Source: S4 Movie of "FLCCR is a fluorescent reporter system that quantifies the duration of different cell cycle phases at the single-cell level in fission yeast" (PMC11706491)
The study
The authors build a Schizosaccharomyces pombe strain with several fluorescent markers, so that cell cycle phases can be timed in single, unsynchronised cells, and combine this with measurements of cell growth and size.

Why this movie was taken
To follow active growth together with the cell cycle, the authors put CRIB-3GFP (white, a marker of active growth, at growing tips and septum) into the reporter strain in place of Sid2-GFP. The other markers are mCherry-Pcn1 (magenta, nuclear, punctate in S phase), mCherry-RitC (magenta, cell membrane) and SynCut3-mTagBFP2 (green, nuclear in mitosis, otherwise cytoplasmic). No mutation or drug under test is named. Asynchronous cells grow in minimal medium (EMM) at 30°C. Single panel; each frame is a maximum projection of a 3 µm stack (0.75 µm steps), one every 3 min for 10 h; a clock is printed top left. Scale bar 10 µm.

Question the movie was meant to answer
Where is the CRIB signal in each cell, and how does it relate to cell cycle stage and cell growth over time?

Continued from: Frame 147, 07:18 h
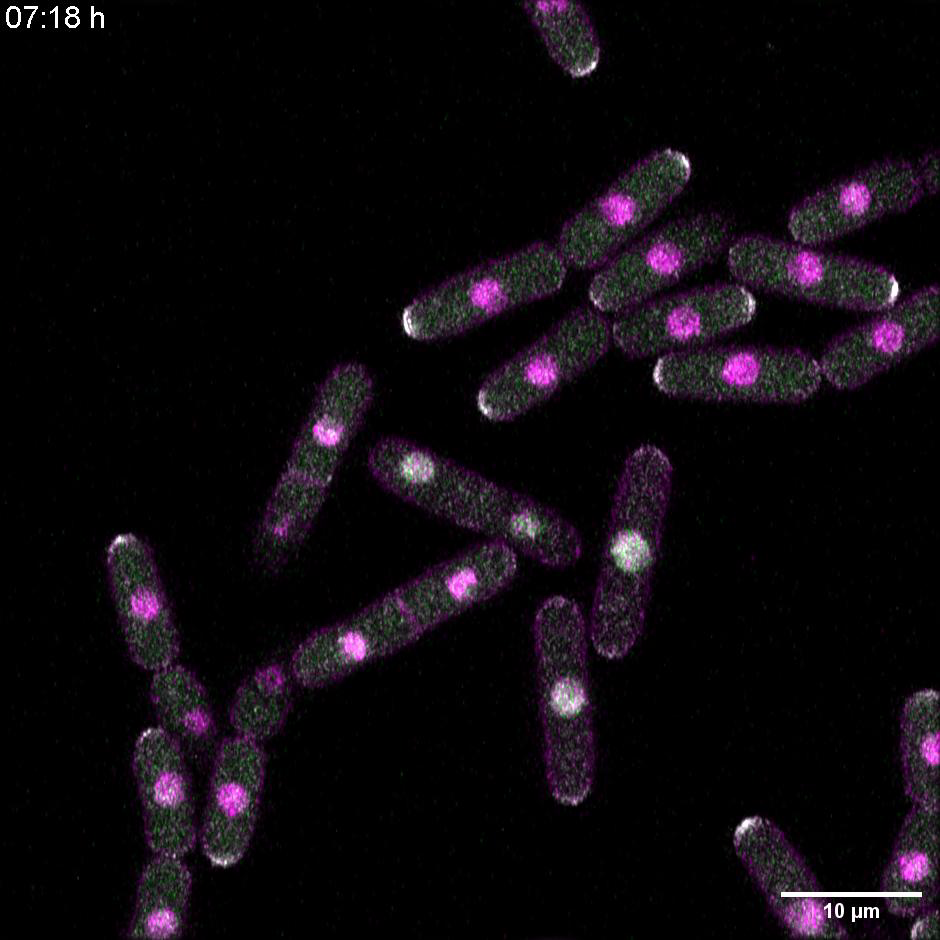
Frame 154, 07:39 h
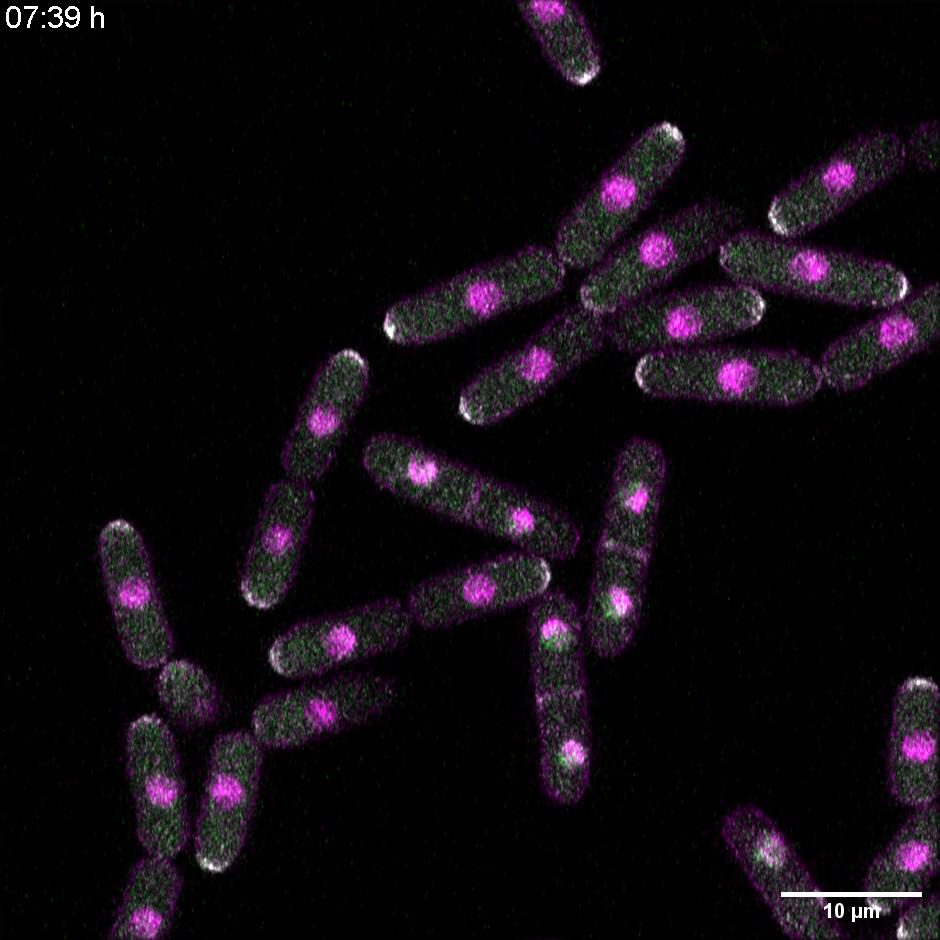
The three middle cells now build septa, and about 12 min separates the first stretching of the nucleus from the septum line in the two that have one. The oblique cell, in anaphase at 07:12, had a mid-cell line by 07:24. Its right neighbour already had small CRIB spots at the cortex beside its stretching nucleus at 07:24 and had a line by 07:36. The lower neighbour had two nuclei by 07:30 and now shows CRIB at its middle as SynCut3 leaves the nuclei. Cdc42 activation at mid-cell therefore starts in anaphase, and the line follows while nuclear SynCut3 is still falling. Compact, uneven Pcn1 in the oblique cell's nuclei remains compatible with S phase.

The long cell that formed its septum line at 07:06 had split by 07:30, and CRIB capped both daughters' outer, old ends. The left-hand pair, split by about 07:24, regained clear outer CRIB more slowly.

At the lower right, another cell imported SynCut3 by 07:30 and lost its tip cap by 07:33. The best-resolved uppermost daughters stay interphase, each about 1–1.5 µm longer.

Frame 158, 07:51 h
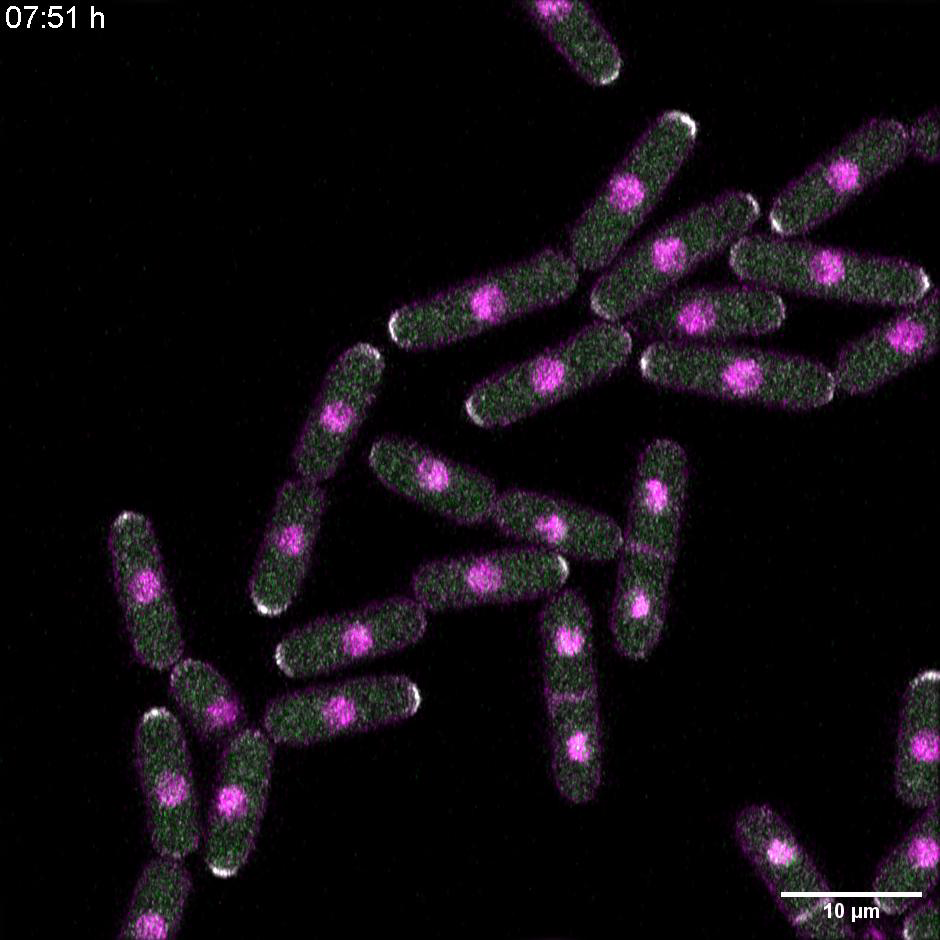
The three middle cells are finishing division, and the CRIB line at the division site completes while SynCut3 is still leaving the nuclei. In the lower neighbour, the CRIB patches at the mid-cell edges became a continuous line by 07:42–07:45, consistent with a septum closing inward, though membrane RitC contributes. The right neighbour's line is dimming but still joins its halves. Its compact, uneven Pcn1 remains compatible with S phase.

The oblique cell pinched at its septum by 07:45 and its daughters now appear separated, 21–27 min after the line formed. Their outer ends carry only faint CRIB, so strong growth polarity has yet to return. The lower-right cell has moved from nuclear SynCut3 to a mid-cell CRIB line.

The interphase daughters keep elongating slowly under old-end caps. One uppermost cell has a weak second cap, possibly starting NETO. Caps appearing suddenly on formerly tilted cells probably reflect refocusing rather than new Cdc42 activation.

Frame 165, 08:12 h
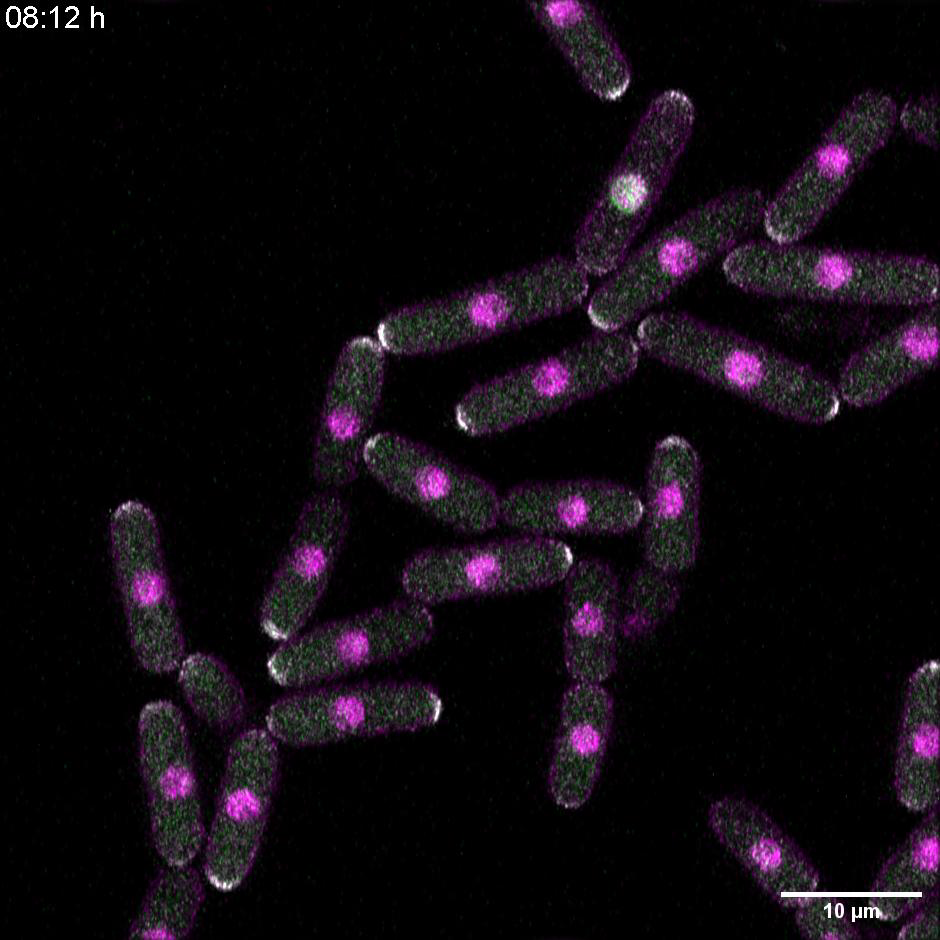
The middle cells complete the return from septum building to tip growth, while the uppermost family starts its next round of mitosis. The oblique cell's daughters regained CRIB caps at their outer, old ends by about 08:00, some 35 min after their septum line formed. The right neighbour bent at its septum by 07:57 and split by about 08:00, and its in-focus daughter has a clear old-end cap by 08:09. The lower neighbour split by 08:06 and its outer ends remain weakly marked. Active Cdc42 therefore seems to rebuild at tips within roughly 10 min of separation, though focus affects the exact timing.

One uppermost cell, about 14 µm long, had imported SynCut3 by 08:09 as its old-end cap faded, and only a faint trace remains now. A neighbour of about 15.5 µm stays interphase with a strong cap, again showing that length alone does not set entry. Another cell's stronger cap shifted to its opposite end; Cdc42 competition between poles is possible, but tilting could explain it.

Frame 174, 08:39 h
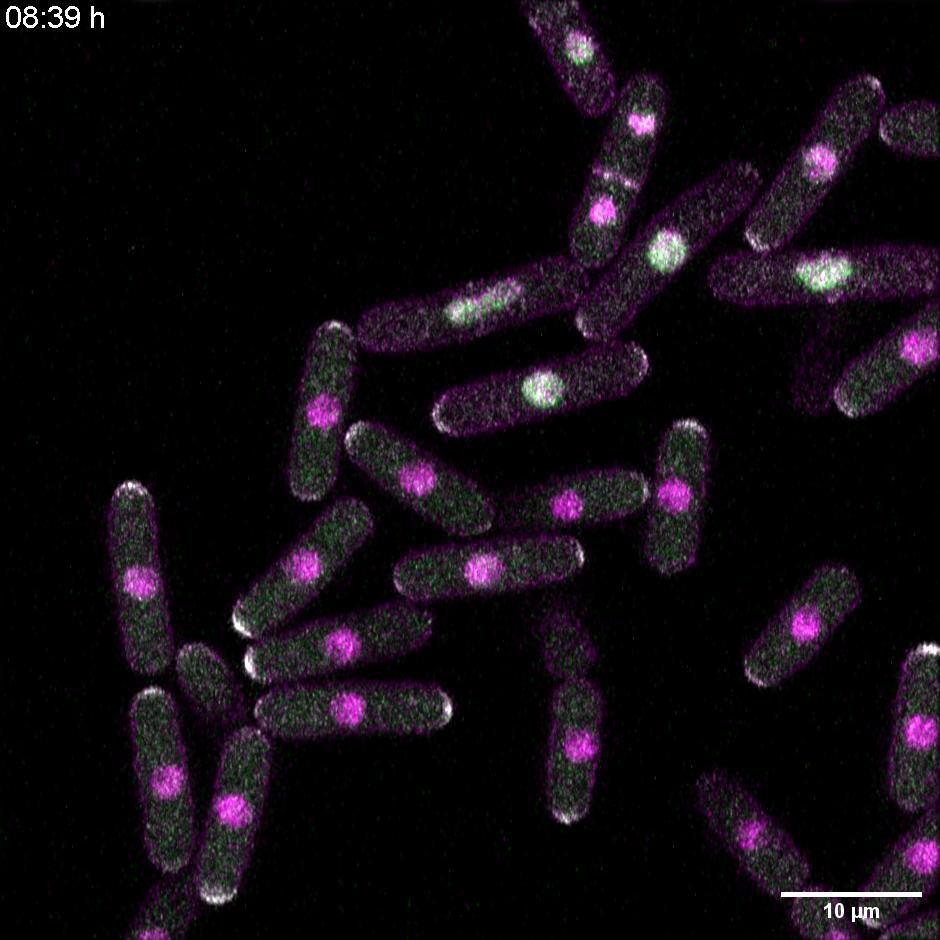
Cdc42 activity collapses at the tips across most of the uppermost family, as five of its cells and a neighbour at the top edge enter mitosis within about 12 min. In the best-resolved ones, SynCut3 is importing by 08:30–08:36. By 08:39 the roughly 15.5 µm neighbour that lagged at 08:12 is in anaphase with bare tips, at about 17 µm. The cell below it has strong SynCut3 but keeps CRIB at both tips, again showing that import and clearing overlap. Such clustering probably reflects shared ancestry and similar cycle length, not signalling between cells.

The cell already in mitosis started stretching its nucleus by 08:18, had two nuclei by 08:21 and a septum line by 08:33. CRIB patches reached its mid-cell cortex by 08:21, while SynCut3 was still strongly nuclear, and the continuous line followed as that signal fell. Its Pcn1 is now compact, compatible with S phase.

Most in-focus lower daughters remain interphase, with caps, and several gained 1–2 µm.

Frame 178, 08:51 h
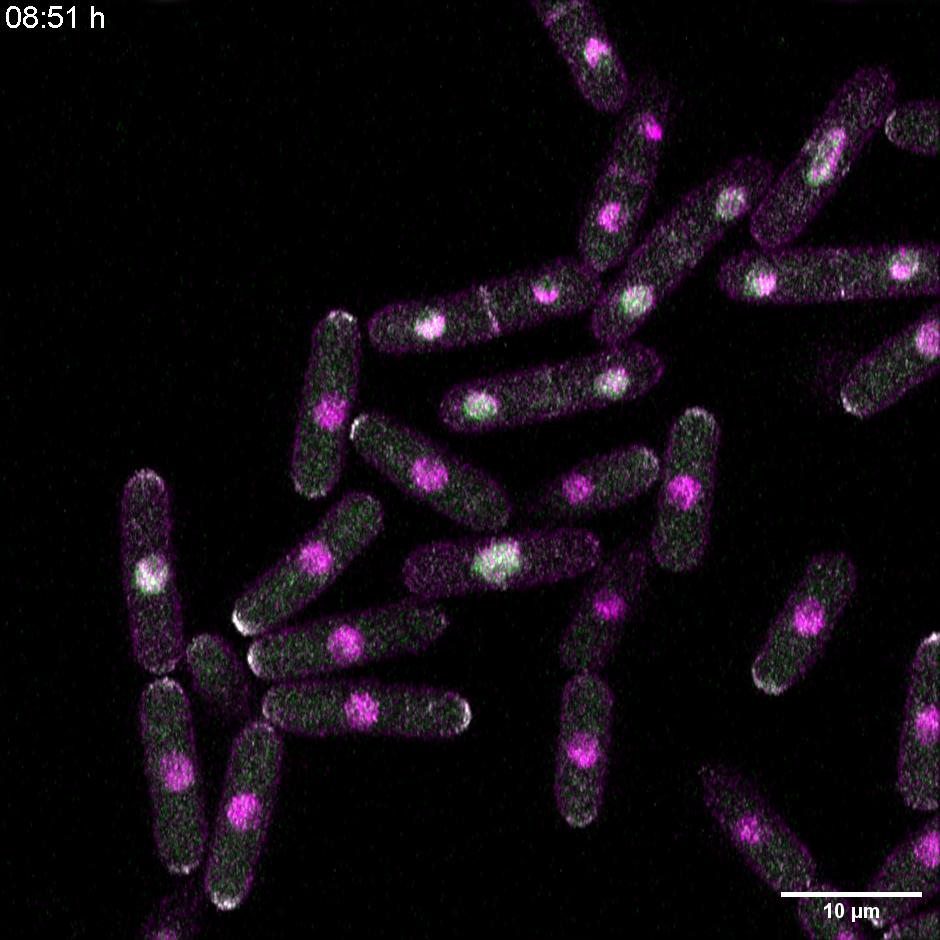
Most of the uppermost family is now in anaphase or later, and these cells show active Cdc42 returning at mid-cell before mitotic exit is complete. The cell that had SynCut3 and two CRIB caps at 08:39 lost its caps as its nucleus stretched by 08:45. It had two nuclei by 08:48, with a small CRIB patch at the cortex between them while both nuclei still held SynCut3. This supports Cdc42 activation in anaphase.

The roughly 17 µm cell was further on: two nuclei by 08:42, a faint line by 08:48 and a clear one now, about 12 min after anaphase, as SynCut3 leaves its nuclei. Its right nucleus shows a compact Pcn1 crescent, which nuclear reshaping, nucleolar exclusion or focus could produce so soon after anaphase as easily as S phase.

Two interphase cells, about 14–15 µm long, imported SynCut3 by 08:42–08:45 and cleared their tips by about 08:48–08:51. The upper one is now stretching its nucleus. A cell at the colony's left edge imported by 08:51, its cap weakening. Most lower daughters remain in interphase with caps.

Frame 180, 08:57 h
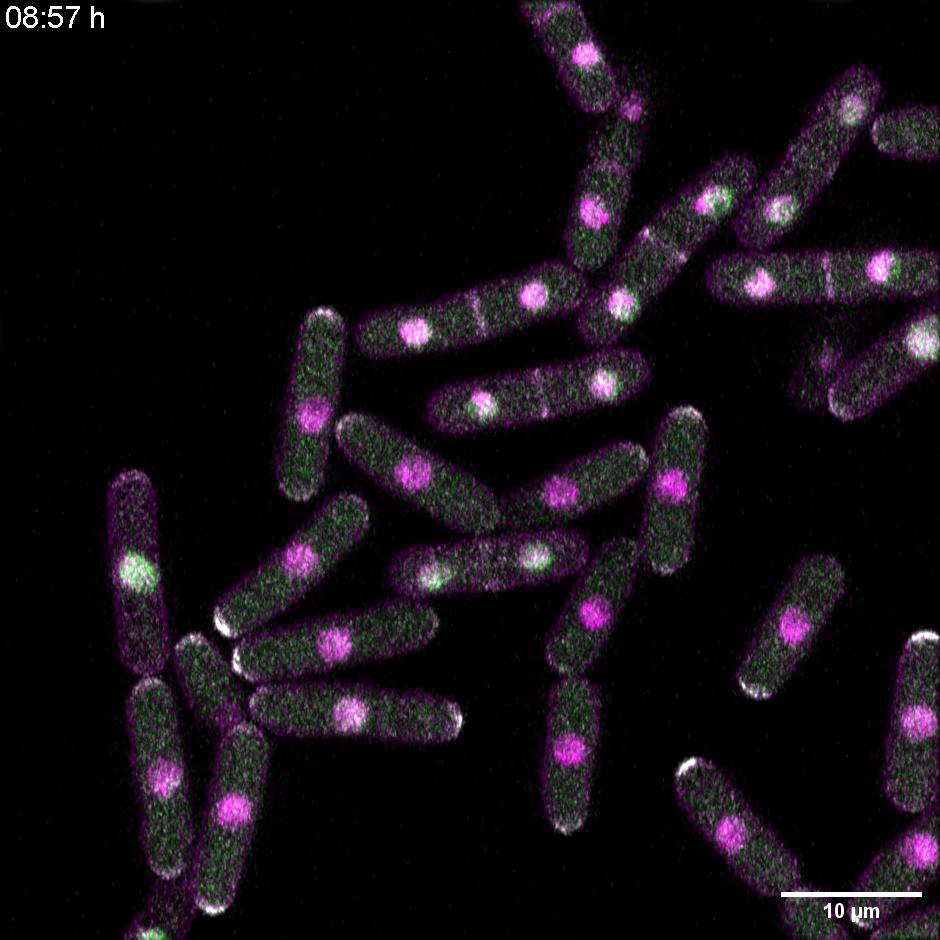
The spindles in two anaphase cells are pulling their chromosome sets apart, while cells slightly ahead turn patches of active Cdc42 into septum lines. In the upper right cell and the central lower one, stretched nuclei became two by 08:54–08:57. Nuclear spacing grew from about 6 to 9 µm in 3 min in the upper right cell, roughly the 1 µm/min typical of spindle elongation; neither cell yet has clear mid-cell CRIB.

The diagonal cell, with two nuclei at 08:51, had only faint mid-cell signal at 08:54 and now shows CRIB at both cortical edges, as SynCut3 leaves its nuclei. The right-hand cell's single patch became a full line by 08:54, so septum recruitment spreads within minutes.

The roughly 17 µm cell's Pcn1 crescent rounded out by 08:54; nuclear reshaping, SynCut3 exit or focus fits such a brief form better than S phase.

The right-edge cell now imports SynCut3 while its cap weakens. The left-edge cell still has one SynCut3-filled nucleus and nearly bare tips.

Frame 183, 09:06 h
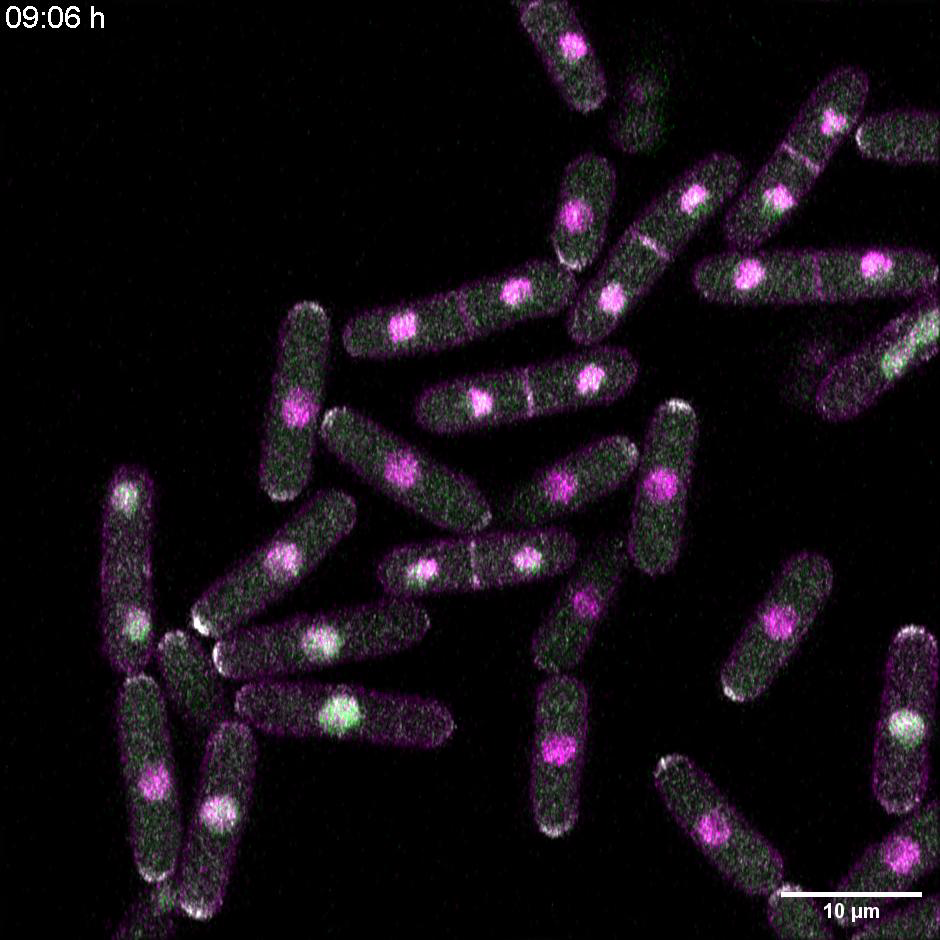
Mitosis now spreads into the lower cells, while the leading cells begin withdrawing active Cdc42 from their finished septum lines. In four lower interphase cells, SynCut3 enters the nucleus by 09:00–09:06. The one that started first has nearly bare tips by 09:06, and the others still carry old-end CRIB, so tip clearing again lags import.

In the left-edge cell, the nucleus stretched at 09:00 and the chromosome sets moved from about 5 to 9 µm apart between 09:03 and 09:06, matching spindle elongation. The right-edge cell lost its cap as its nucleus stretched.

The two cells already in anaphase gained mid-cell CRIB patches by 09:03 and lines by 09:06, confirming rapid septum recruitment.

In the roughly 17 µm cell and the right-hand one, CRIB faded from the septum, leaving mostly RitC membrane, with faint CRIB returning at outer ends before splitting. Above them, one daughter regained an outer cap about 6 min after separating.

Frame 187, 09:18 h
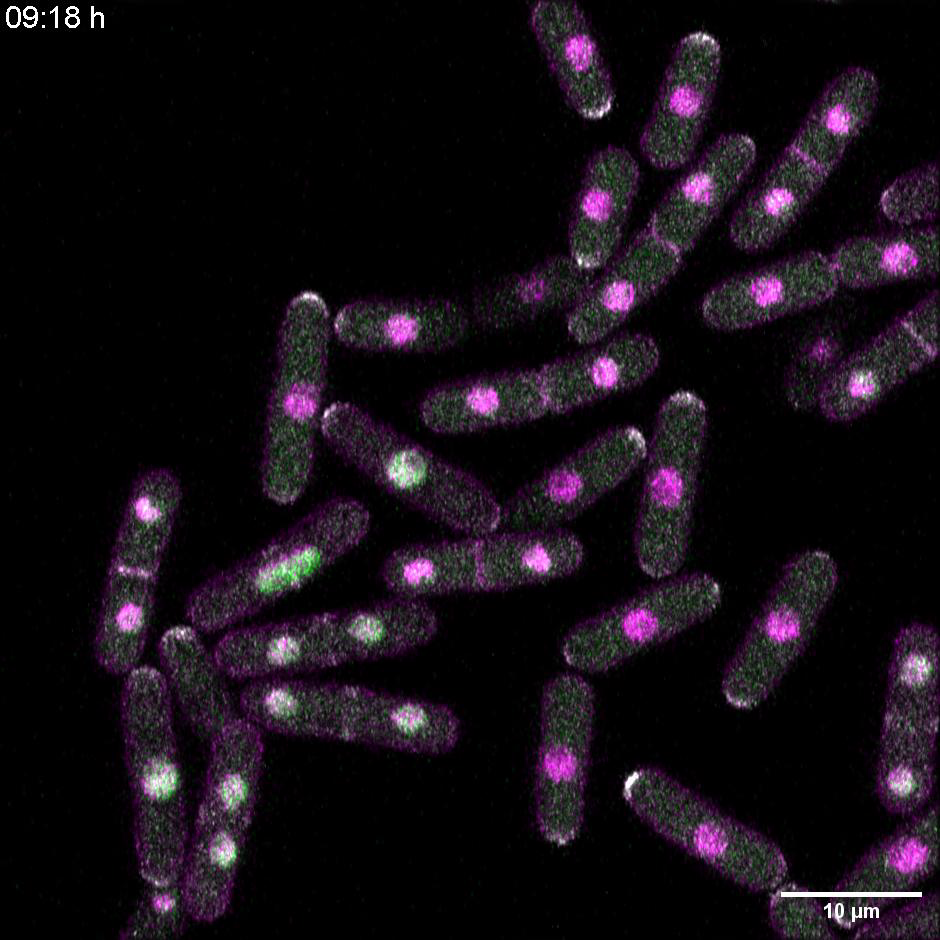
The lower cells pass through anaphase nearly together, while the upper cells clear active Cdc42 from their septa and separate. In all four that were clearly importing SynCut3 by 09:06, tip CRIB faded before the nucleus stretched, and all now have two nuclei. In the clearest, the chromosome sets moved from about 5 µm apart at 09:12 to 8 at 09:15 and 9 now, with faint CRIB at mid-cell. A neighbour that was half-way through import at about 09:06 lost its strong cap by 09:15 and is now stretching its nucleus, so import to anaphase takes about 11 min, much as in earlier cells. Two more cells have just imported SynCut3 and retain weak caps.

The left-edge cell built a CRIB line by 09:12. In older septa CRIB faded first, leaving mainly RitC membrane; the right-hand cell and the roughly 17 µm cell then split by 09:15–09:18, probably once enough septum wall was digested. Weak outer-tip CRIB in still-joined cells again shows that repolarisation can precede separation.

